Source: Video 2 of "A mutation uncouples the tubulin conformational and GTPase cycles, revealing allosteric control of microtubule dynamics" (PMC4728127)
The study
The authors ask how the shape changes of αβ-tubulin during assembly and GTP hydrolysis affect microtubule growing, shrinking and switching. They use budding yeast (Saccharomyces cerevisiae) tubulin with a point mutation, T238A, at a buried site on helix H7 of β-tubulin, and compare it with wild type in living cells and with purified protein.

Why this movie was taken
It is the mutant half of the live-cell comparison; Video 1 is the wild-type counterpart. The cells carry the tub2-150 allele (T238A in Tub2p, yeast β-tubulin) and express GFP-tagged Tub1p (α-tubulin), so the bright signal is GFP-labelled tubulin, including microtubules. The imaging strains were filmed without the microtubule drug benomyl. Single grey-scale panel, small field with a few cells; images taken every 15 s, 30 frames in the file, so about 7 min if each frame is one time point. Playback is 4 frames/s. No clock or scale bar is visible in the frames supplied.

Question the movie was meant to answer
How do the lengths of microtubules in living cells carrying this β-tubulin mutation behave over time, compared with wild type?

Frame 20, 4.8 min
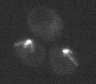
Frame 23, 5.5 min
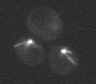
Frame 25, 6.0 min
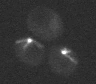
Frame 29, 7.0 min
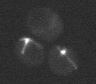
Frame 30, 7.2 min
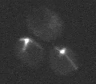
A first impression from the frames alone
A microtubule leaves the cortex, swings inward, then a tip returns to nearly the same cortical place and stays. Seen: at about 4.2 min (frame 18) the long arm's tip is at the cell edge facing the neighbour. By 4.8 min it has shortened and pivoted deep into the cell. From 5.0 min it swings back outward, and by about 6.0 min a tip is again near the place it left. A tip stays close to that spot to 7.2 min, although the arm becomes much fainter. The notes describe the swing but not the return to the same place. Inference: the cortex there may hold a capture site (dynein-Num1, Bud6 or an old bud-site landmark), found by pivoting with little regrowth. Established: yeast astral microtubules use cortical capture and sliding. Alternatives: SPB position and the round cell outline leave few reachable places; nuclear rotation or tilt swings the arm; or a different, fainter polymer is recaptured.

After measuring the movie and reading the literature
Shrinking microtubule swings, regrows to same cell edge
In one yeast cell a microtubule arm shrank, swung inward for about a minute, then swung back and regrew to end about 0.2 µm from where it had been; this single event needs no special site on the cell edge, though none is excluded, and the movie is probably of wild-type cells rather than the mutant in its legend.

Missing tests first: there is no z-stack, no cortical marker and no num1 or dynein deletion here, so neither capture nor contact with the cortex can be tested. Everything below concerns 1 event in 1 arm of 1 cell.

Seen: the long arm's tip left, and a tip came back. Mean tip positions before (frames 13-18) and after (25-30) differ by 1.4 px, about 0.2 µm. The details differ from the first reading. From frame 8 to 16 the tip travelled about 2.3 µm along the cell edge while the arm shortened, and it was near the departure place only in frames 13-18. The arm then shortened to about 1.5 µm while turning from 20° to 60°. By frame 22 it had swung back to 36° with the tip still about 0.6 µm short, and it then regrew at 0.50 µm/min. Holding at the tip therefore did not make the return swing.

Is the coincidence of place remarkable? The answer depends on the null. A uniform bearing gives 6-10% within 2 px, a random walk without rest direction 6%, and a wandering bearing with a rest direction 39-71%, but only 5-11% for a separation as close as seen. Swing-and-return occurs in 2 of 4 long arms, and the full shrink-and-regrow sequence in this arm only. So the finding is neither shown to be geometry nor shown to be a site.

The opposite arm dips in the same frames and the spindle pole shifts, suggesting tilt or pole motion. The returning arm is half as bright, but only distally, and the neighbour's arm fades too; a lost bundle partner or a height change are both open.

I favour ordinary growth, shrinkage and pivoting, at about 70%; the cause is untested. Pivoting search (PMC3983083) and capture-shrinkage (PMC6080947) are described for yeast. Only the coincidence of place is left as new.

Side result: both Fig. 1B panels (2 of 2, by eye) match the end of the opposite video. Length variation agrees: 0.29 for this arm, 0.04 and 0.12 for two arms of Video 1, while the text calls the mutant static. The videos are very probably swapped, so this cell is probably wild type. Against: this arm's rates are about half the tabulated wild-type values and it is longer than the wild-type average.

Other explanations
Rivals overlap, so figures do not sum to 100%.

1. Local cortical capture site (Num1/dynein, Bud6, old bud site), about 12%. For: tip near one place for 6 frames before and 6 after; it travelled along the edge while shortening; chance is low under several nulls. Against: it was moving until f13, recovered its bearing before arrival, contact is unproven. No marker or deletion: not testable here.

2. A different or single remaining polymer returns, about 25%. For: contrast halves. Against or ambiguous: loss is distal only, and the neighbour arm also falls from 44-47 (f22-24) to 17-24 (f26-30).

3. Tilt or focus gives much of the apparent shortening, about 20%. For: SPB shift, opposite arms dipping together. Against: steady lengthening over several frames. Not testable without z.

4. Drift or spliced frames, under 3%.

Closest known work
Nearest: PMC3983083 (Baumgärtner & Tolić 2014), passages opened: budding-yeast astral microtubules pivot about the SPB and search for cortical anchor sites; random-like, largely Kar9-driven. Same: pivoting search. Differs: mitotic cells; the passages read do not test return to a place. Left as new: only the coincidence of place in 1 arm.

PMC6080947 (2018), passages opened: dynein-Num1 end capture-shrinkage and sliding, citing Bud6/Bim1/Kip3 capture-shrinkage. Same: shortening microtubule held at the cortex. Differs: identified molecules.

PMC4728127 (source), passages opened: rates only. Older classic studies did not appear in searches; PMC2139864, an id tried from memory, is not in the collection.

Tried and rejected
Automatic ridge tracer failed at frame 3; tips were refined from hand-set positions. Drift, repeated frames and bleaching do not produce the return. Rigid aster rotation rejected: left and right arms turn in opposite senses. My earlier statement that both Video 1 arms repeatedly return is withdrawn: with a fixed criterion only 1 of those 2 does. Chance is not settled: nulls run from 5% to 71%. The ridge walk of a check breaks in some frames and is a rough length measure.

